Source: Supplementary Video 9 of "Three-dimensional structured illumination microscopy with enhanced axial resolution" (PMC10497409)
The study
The authors develop optical and deep learning methods for 3D SIM, a super-resolution fluorescence technique, and test them on fixed and living cells. One is a chain of neural networks applied to volumes recorded at low light: two denoising steps, then an "isotropization" step aimed at resolution along the depth (z) axis.

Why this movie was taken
It applies the chain to live human U2OS cells expressing LAMP1-EGFP, a lysosomal membrane marker (shown in grey). There are three segments. First, 3D projections after all steps (scale bar 5 µm). Second, higher magnification views of a region boxed in yellow in the first segment, in four panels: raw reconstruction (top left), 1st step denoising (top right), 2nd step denoising (bottom left), 3rd step isotropization (bottom right). Third, axial (XZ) planes along yellow lines in the second segment, same four panels (scale bar 2 µm). The printed clock reads 0.0 s in the first frame and 857.5 s in the last. Panels other than raw are network predictions.

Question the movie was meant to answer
What do LAMP1-marked lysosomes look like and do over time, and how does their appearance compare between processing steps, in lateral and axial views?

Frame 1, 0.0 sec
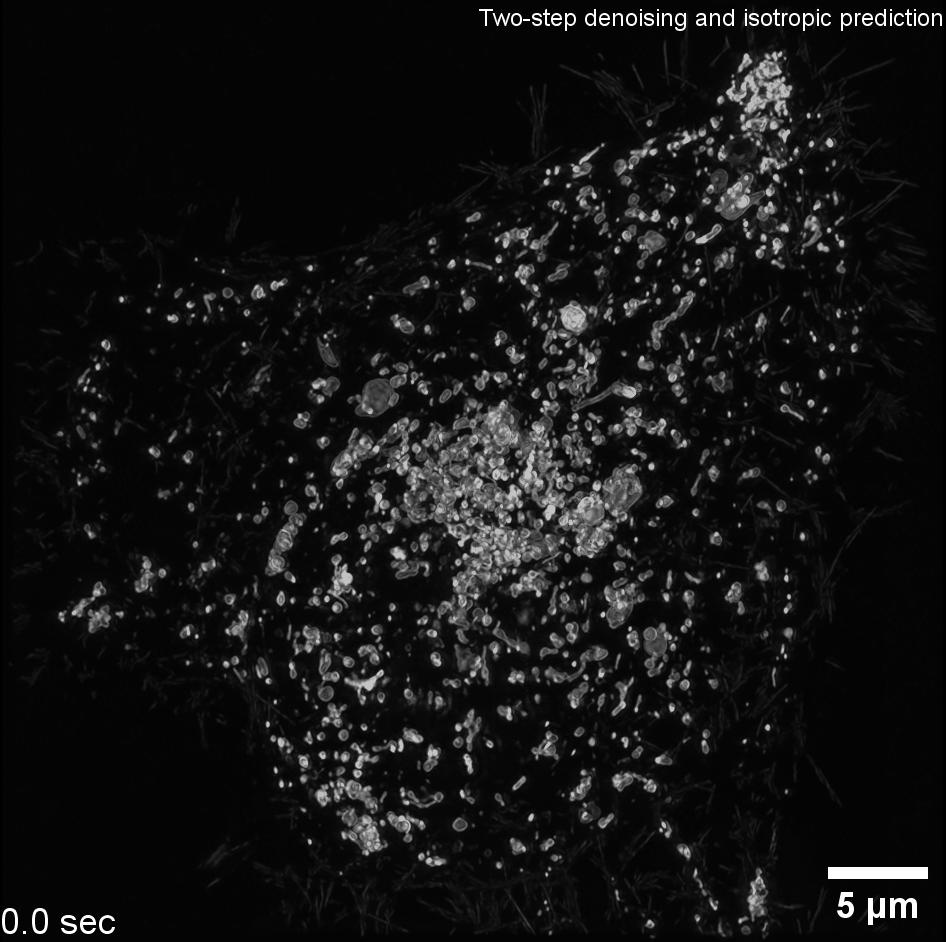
This U2OS cell carries its degradative compartments, lysosomes and late endosomes, outlined by LAMP1-EGFP. LAMP1 spans their limiting membrane, so larger organelles appear as rings around dim lumens rather than filled spots. In other work, these organelles receive endocytic and autophagic cargo, digest it with acid hydrolases, and exchange membrane and contents by fusion, fission and tubulation. Dynein draws them along microtubules toward the cell centre, while kinesins carry them outward.

At the start, the population is very uneven. Hundreds of vesicles crowd into a central cluster, probably around the microtubule-organizing centre, while others are scattered to the margins and gather densely at several cell corners, as expected if outward transport delivers them there. Most are rings or dots well under a micrometre across. Tubular forms are common too: roughly a quarter of the isolated organelles outside the cluster are at least twice as long as they are wide. One vacuole near the cluster spans about 2 µm, with smaller vesicles beside it. Some large bodies look packed with internal membrane or smaller vesicles, but in a projection, stacked organelles could look the same. The faint straight fibres at the periphery are probably filopodia or retraction fibres carrying a little surface LAMP1.

The time series can test which organelles move, contact or reshape; this single network-predicted frame shows only their arrangement.

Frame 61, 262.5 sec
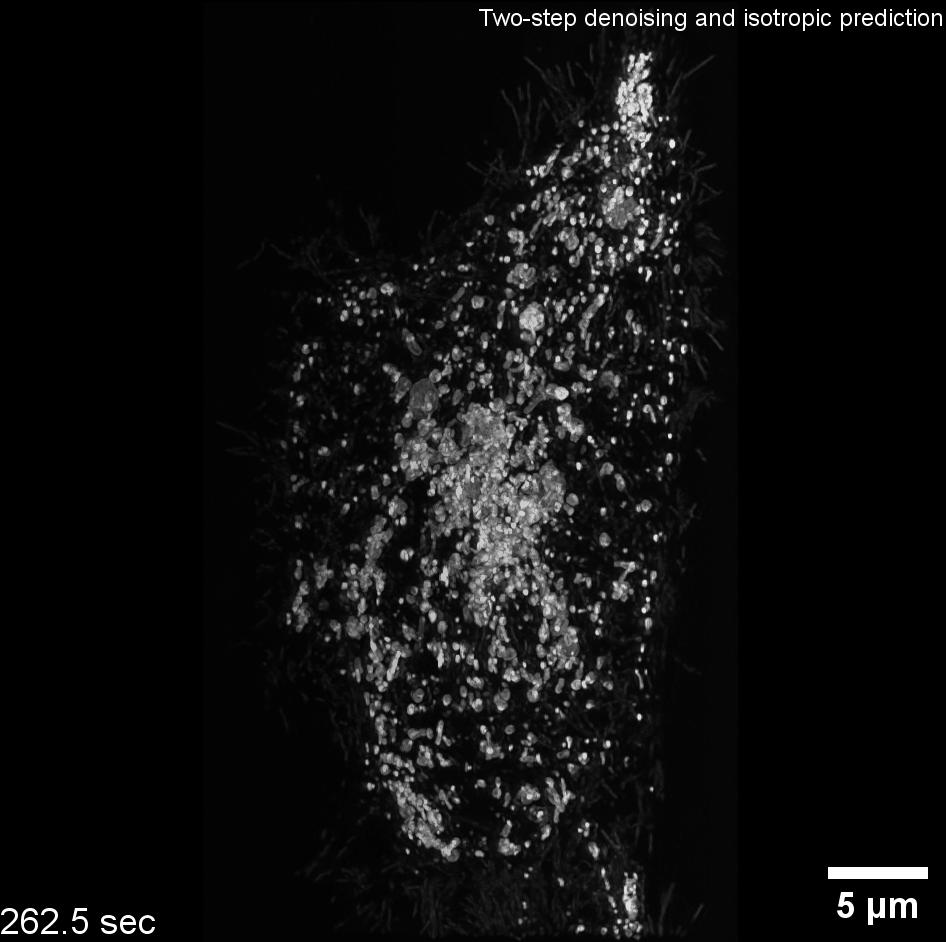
The large lysosomal compartments hold their places over these four minutes, while small vesicles reshuffle around them. The cell has not contracted: the projection is turning about its long vertical axis, which narrows the cell sideways, piles organelles over one another and makes the central cluster look denser.

Positions along that axis are unaffected by the turn, and there the bright packed body, the large vacuole beside the cluster and the clusters at the cell corners shift by only a fraction of a micrometre. Two elongated organelles between the cluster and the upper corner also persist, one a tail ending in a bright bulb, so they look like lasting tubular compartments rather than brief trails of transport. Among the small vesicles, some near these bodies change neighbours or can no longer be matched. Probably big organelles are held by crowding, tethers and drag from the cytoskeleton, while small ones ride motors in short runs. With the view turning, I cannot separate new contacts or fusion from overlap.

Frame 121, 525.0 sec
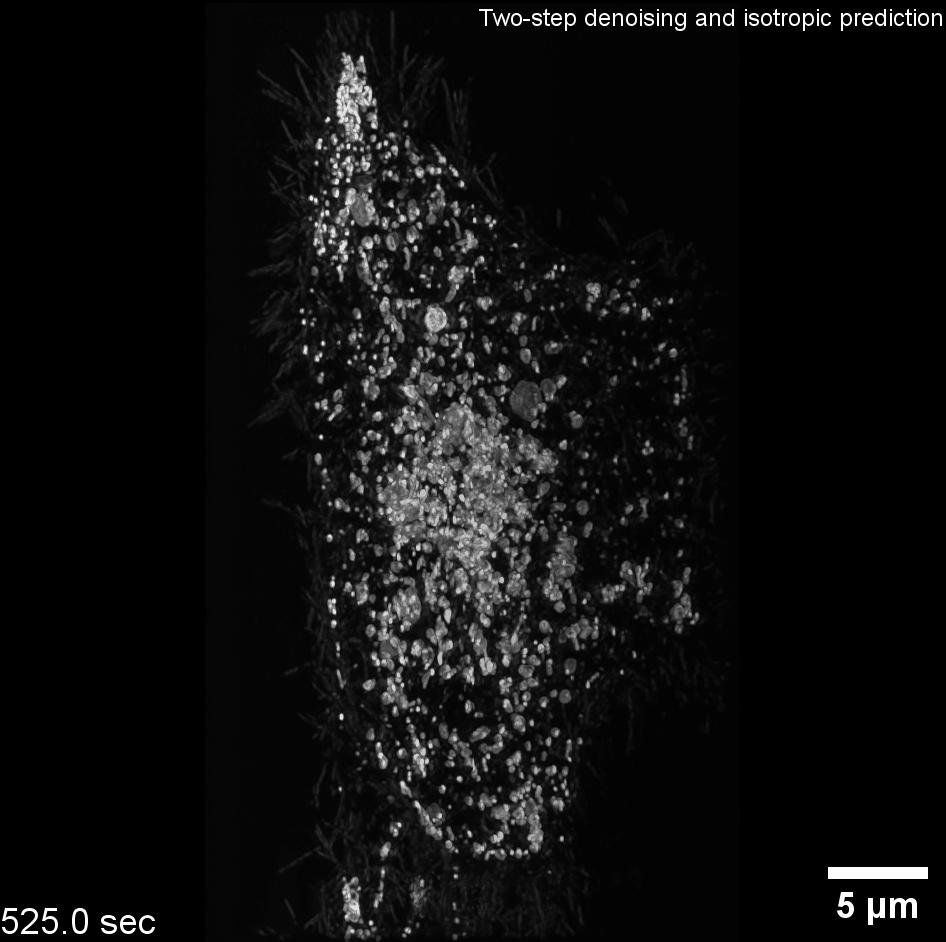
The lysosome population keeps its overall layout over these four minutes, and the turning view now shows how it is built in depth. Edge-on, at about 385 s, the cell is a flat wedge: organelles stack through some 3–4 µm around the centre, where the edge of the volume seems to cut them off, but lie within about 1 µm in the upper corner. The crowded centre is therefore probably a multilayered pile, and the thin corner holds nearly a single sheet.

The cell is now seen from its opposite face, so the left-right reversal is not migration. Along the turning axis, the packed body, the large vacuole and the corner clusters have barely moved. The packed body stays round and granular at several angles, which favours internal membranes or adhering vesicles over chance overlap, though these are network predictions. The bright bulb of the tailed compartment can probably be followed through the turn, because a bright body stays at its height and near the place rotation predicts. At 525 s it still has a thin tail roughly 2 µm long, so this is a long-lived tubule. The other elongated organelle and most small vesicles cannot be matched securely, so their movements or fusions stay unresolved.

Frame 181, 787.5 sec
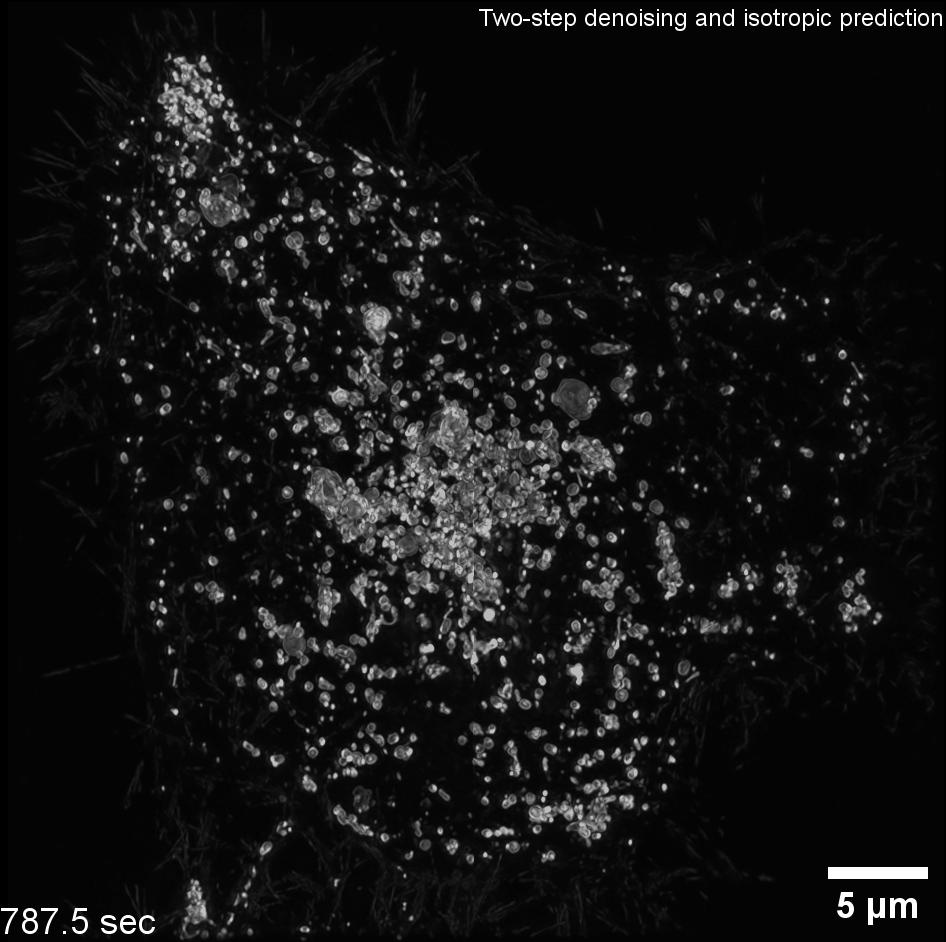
The lysosomal system keeps its architecture for over thirteen minutes, but many organelles have become rounder. The turning projection is again face-on, from the opposite side, so the apparent spreading is not cell spreading, and shapes can be compared with the mirror-image start. Among isolated organelles outside the pile, those at least twice as long as wide have fallen from about 27% in the first 90 s to about 18–20% in the last 90 s. The tailed compartment fits this trend: its long tail, still visible at 525 s, is no longer seen from 560 s. Its bulb stays at the same height, beside a piece only about a micrometre long. The tail may have retracted, been cut by fission or swung out of sight; the frames do not show which. Other short tubular forms persist.

The large vacuole is still about 2 µm wide with a small neighbour, showing no obvious swelling or fragmentation. Near the upper corner, a granular large body and a dimmer vacuole stay side by side, favouring real apposition, perhaps a tether; no fusion is visible. The packed body holds its place, with smaller vesicles against its lower side since about 630 s, which suggests attachment. Many small vesicles still cannot be followed securely.

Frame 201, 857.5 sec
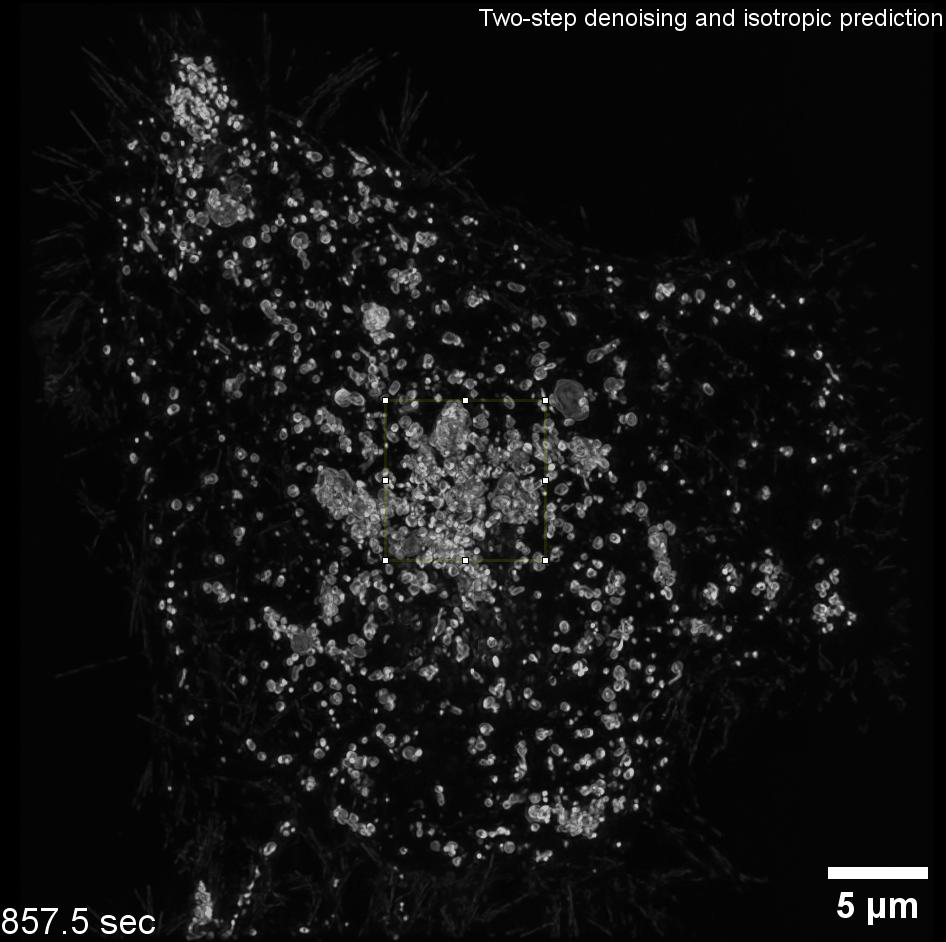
The lysosome population ends the recording, after just over fourteen minutes, with its architecture intact while individual organelles keep reorienting. The elongated compartment above the large vacuole pivots from nearly horizontal to oblique, mostly after about 805 s. One end shifts by roughly 0.3 µm along the turning axis, which rotation of the view cannot produce, so it probably swings on a local attachment, pushed by neighbours or pulled by motors. The vacuole stays about 2 µm wide but becomes less round, perhaps from pressing vesicles or from the changing view.

The packed body keeps its place, and the small vesicles against its lower side are still there at 857.5 s, though their outlines rearrange, which supports lasting attachment over chance overlap. Some bright, filled spots below the central pile vanish or dim between 787.5 and 805 s. At least one had been bright at 717.5 s, absent at 735–752.5 s and bright again at 770 s. Such blinking fits organelles crossing the edge of the imaged depth, or unstable reconstruction, better than degradation. A large granular body becomes clearer on the pile's flank by about 822 s, which movement in depth could also explain, so fusion is not established.

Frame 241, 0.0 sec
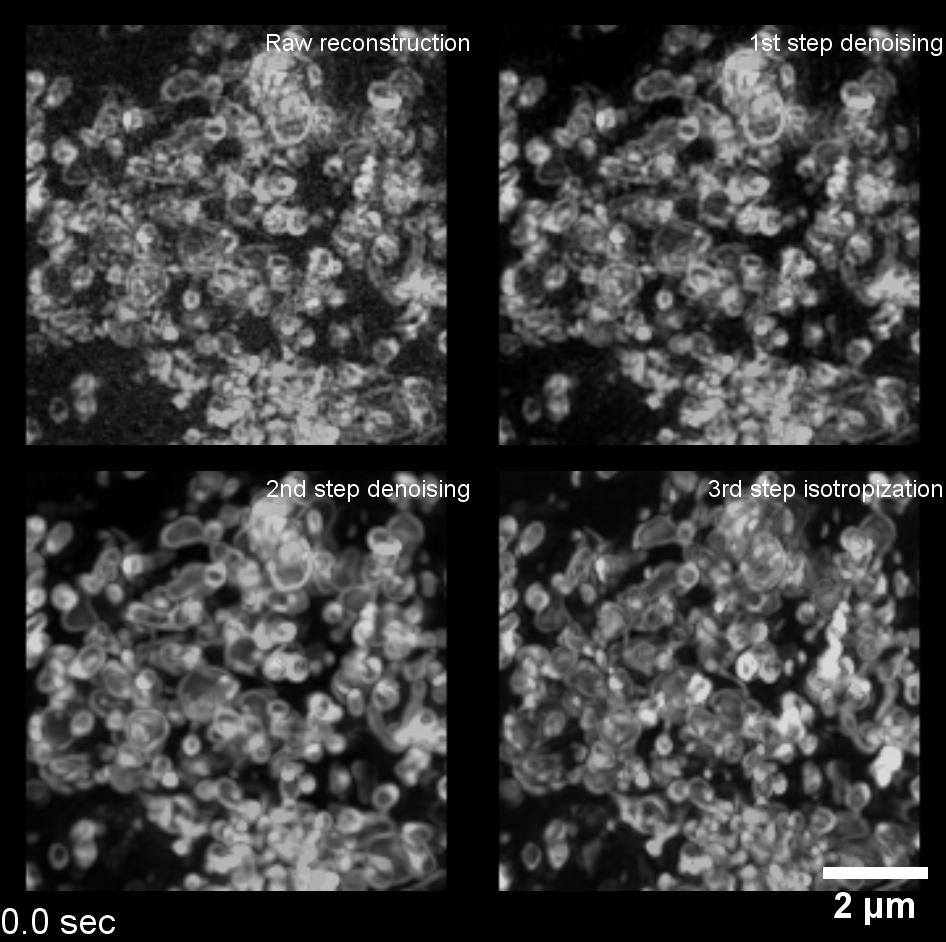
The lysosomes of the central pile are now seen individually, with the clock back at the start, so this is a closer look rather than a change in the cell. The pile consists mostly of separate vesicles about 0.2–0.6 µm across, with a few elongated or curved compartments. Many LAMP1 rings are already visible in the raw reconstruction, so thin membranes around dim lumens are not an invention of the networks.

The large body at the pile's upper edge contains a distinct ring about 0.7 µm wide, and isotropization shows several overlapping outlines there. That favours clustered or enclosed vesicles, but projection overlap remains possible. Below lies a denser group of small vesicles beside a sparse pocket, much the mirror image of the boxed region at 857.5 s seen from the opposite face, so this layout probably persists throughout. Several clumps brighten only after isotropization, so their brightness should not be read as more LAMP1.

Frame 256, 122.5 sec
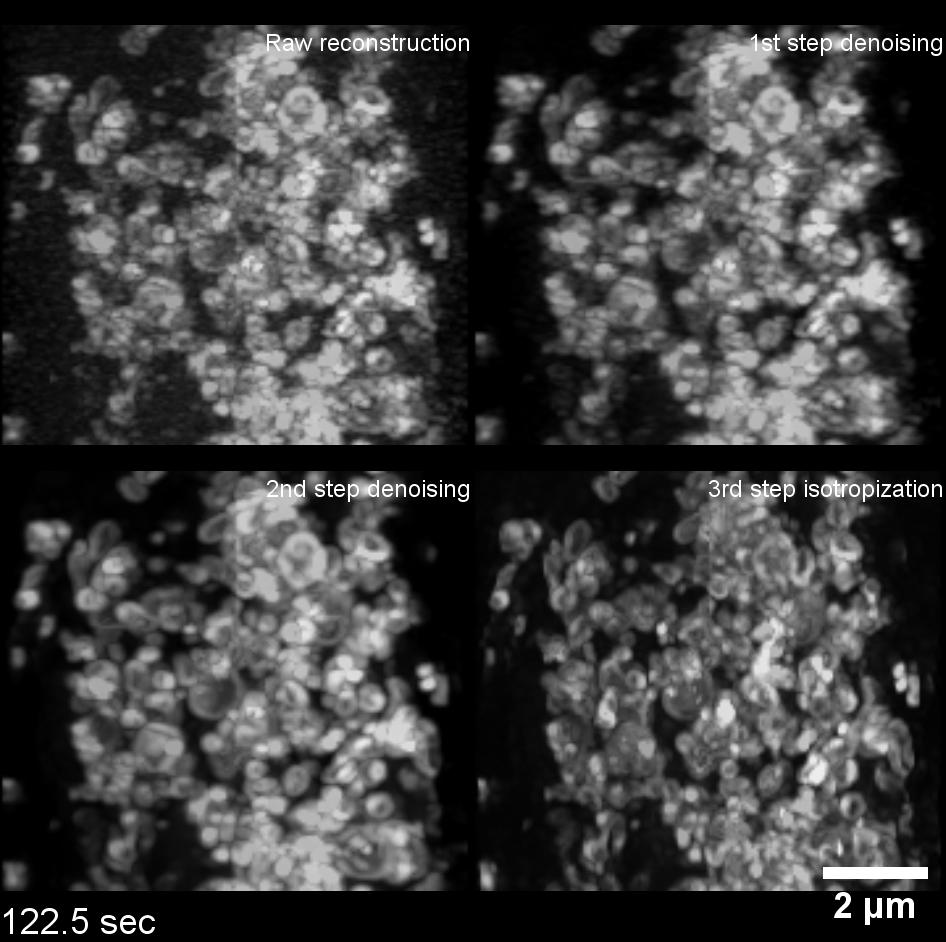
The central pile keeps its main lysosomal compartments over these two minutes, while the closer projection turns around its vertical axis and stacks them in new ways. The large body at the pile's upper edge shifts by only about 0.1 µm along that axis. Its ring, now about 0.8 µm wide, still surrounds a smaller bright structure from several angles, including in the raw reconstruction. That strengthens the case for real enclosed membrane, as in a multivesicular or autolysosomal compartment, over chance overlap.

A large round compartment in the lower part of the pile does seem to move, drifting about 0.3 µm downward along the axis. Such slow movement suggests jostling or a loose tether rather than a sustained motor run. One of the elongated compartments near the upper body curves but stays recognizable for at least 85 s, so it is probably flexible and fairly long-lived. Most small vesicles cannot be matched through the turn, so no fusion or fission can be claimed.

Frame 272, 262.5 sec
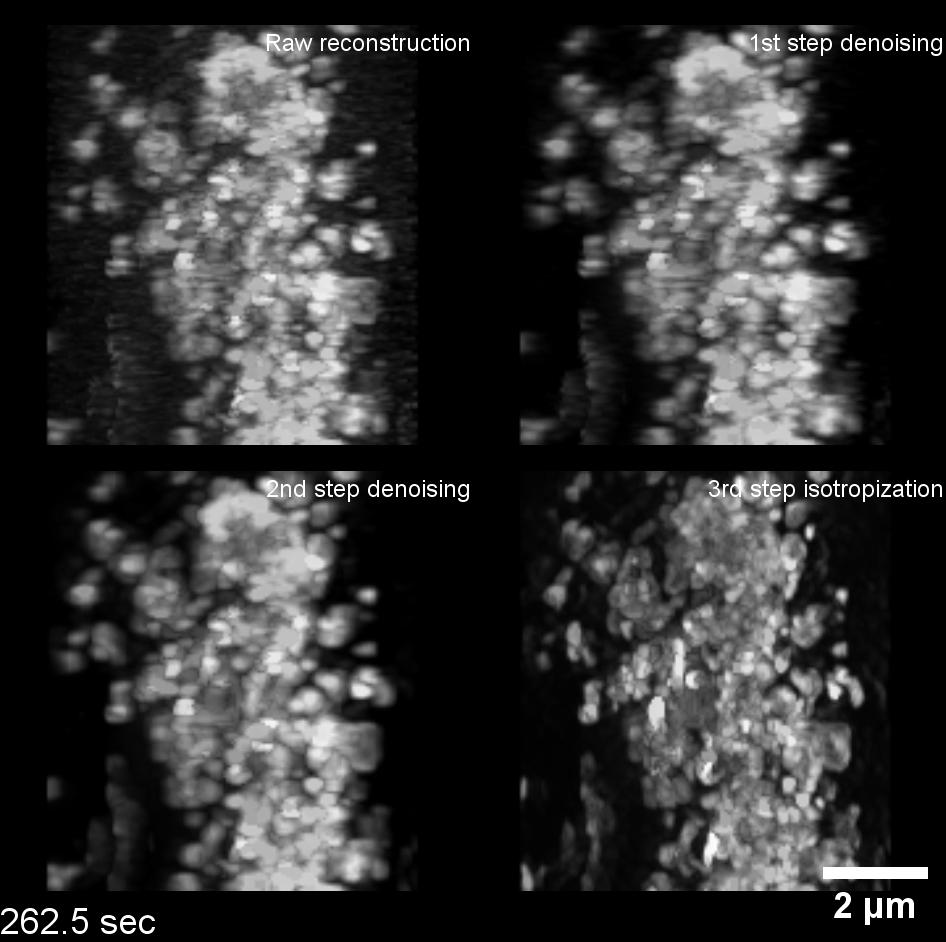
The central pile still holds its large lysosomal compartments in place, while at least one small vesicle on its flank appears to travel. That bright vesicle, recognizable from 157.5 s, barely moves until about 175 s, then shifts about 0.25–0.3 µm downward along the turning axis by 245 s. By 262.5 s a vesicle lies a further 0.35 µm along the same path, about 0.6 µm in all. That last vesicle is smaller and dimmer, so only the earlier shift is reasonably secure; a neighbour could have taken its place. A bright pair about 2 µm below moves only about 0.1 µm, so the whole cell has not drifted. Uneven steps of this kind would fit a brief microtubule motor run after a pause, though local jostling remains possible.

The upper body's ring keeps its axial position within about 0.1 µm until at least 227.5 s, then becomes hard to pick out. This need not mean rupture or filling: rings across the pile also turn into solid blobs as the oblique view exposes coarser depth resolution. Isotropization restores narrower outlines, but these are predictions. Fusion and the lower compartment's further drift remain unresolved.

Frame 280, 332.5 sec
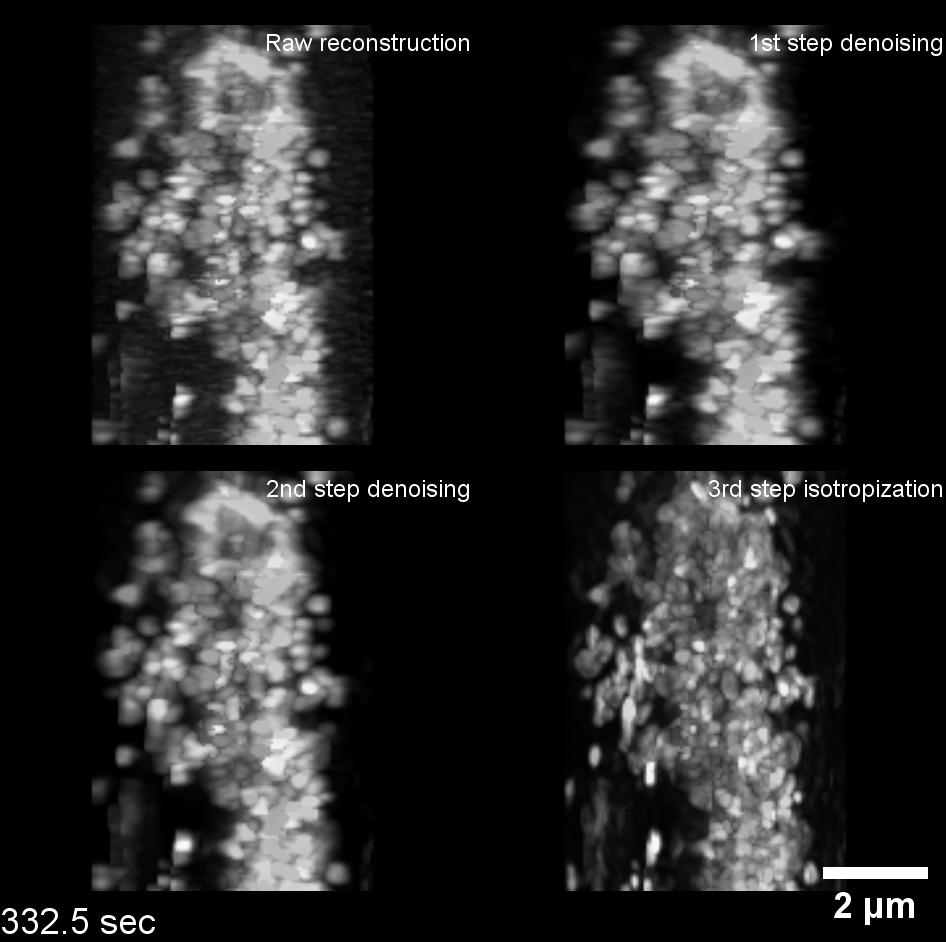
The central pile's lysosomal compartments mostly keep their places over these 70 seconds, with no new directed run that can be followed securely. The turn toward an edge-on view accounts for most of the change in outline. A bright vesicle that seems to leave the lower pile keeps the same height to within about 0.1 µm, so rotation has uncovered it rather than a motor carrying it outward. The bright pair on the opposite flank also stays level.

The large upper body shows a dim interior about 0.9 µm wide beneath a bright LAMP1 cap, with a small bright structure inside that becomes clear from about 315 s, including in the raw reconstruction. The earlier loss of its ring therefore probably reflected viewing angle, not rupture. Persistent internal structure favours a multivesicular or autolysosomal compartment, although vesicles in front or behind could contribute; isotropization breaks this area into many small outlines. Where the earlier traveller was heading, a small vesicle sits about 0.15 µm further along at 280 s and then holds its height within about 0.1 µm to at least 315 s. If it is the same vesicle, its run has ended in a pause, but it is dimmer at 280 s, so the identity is uncertain.

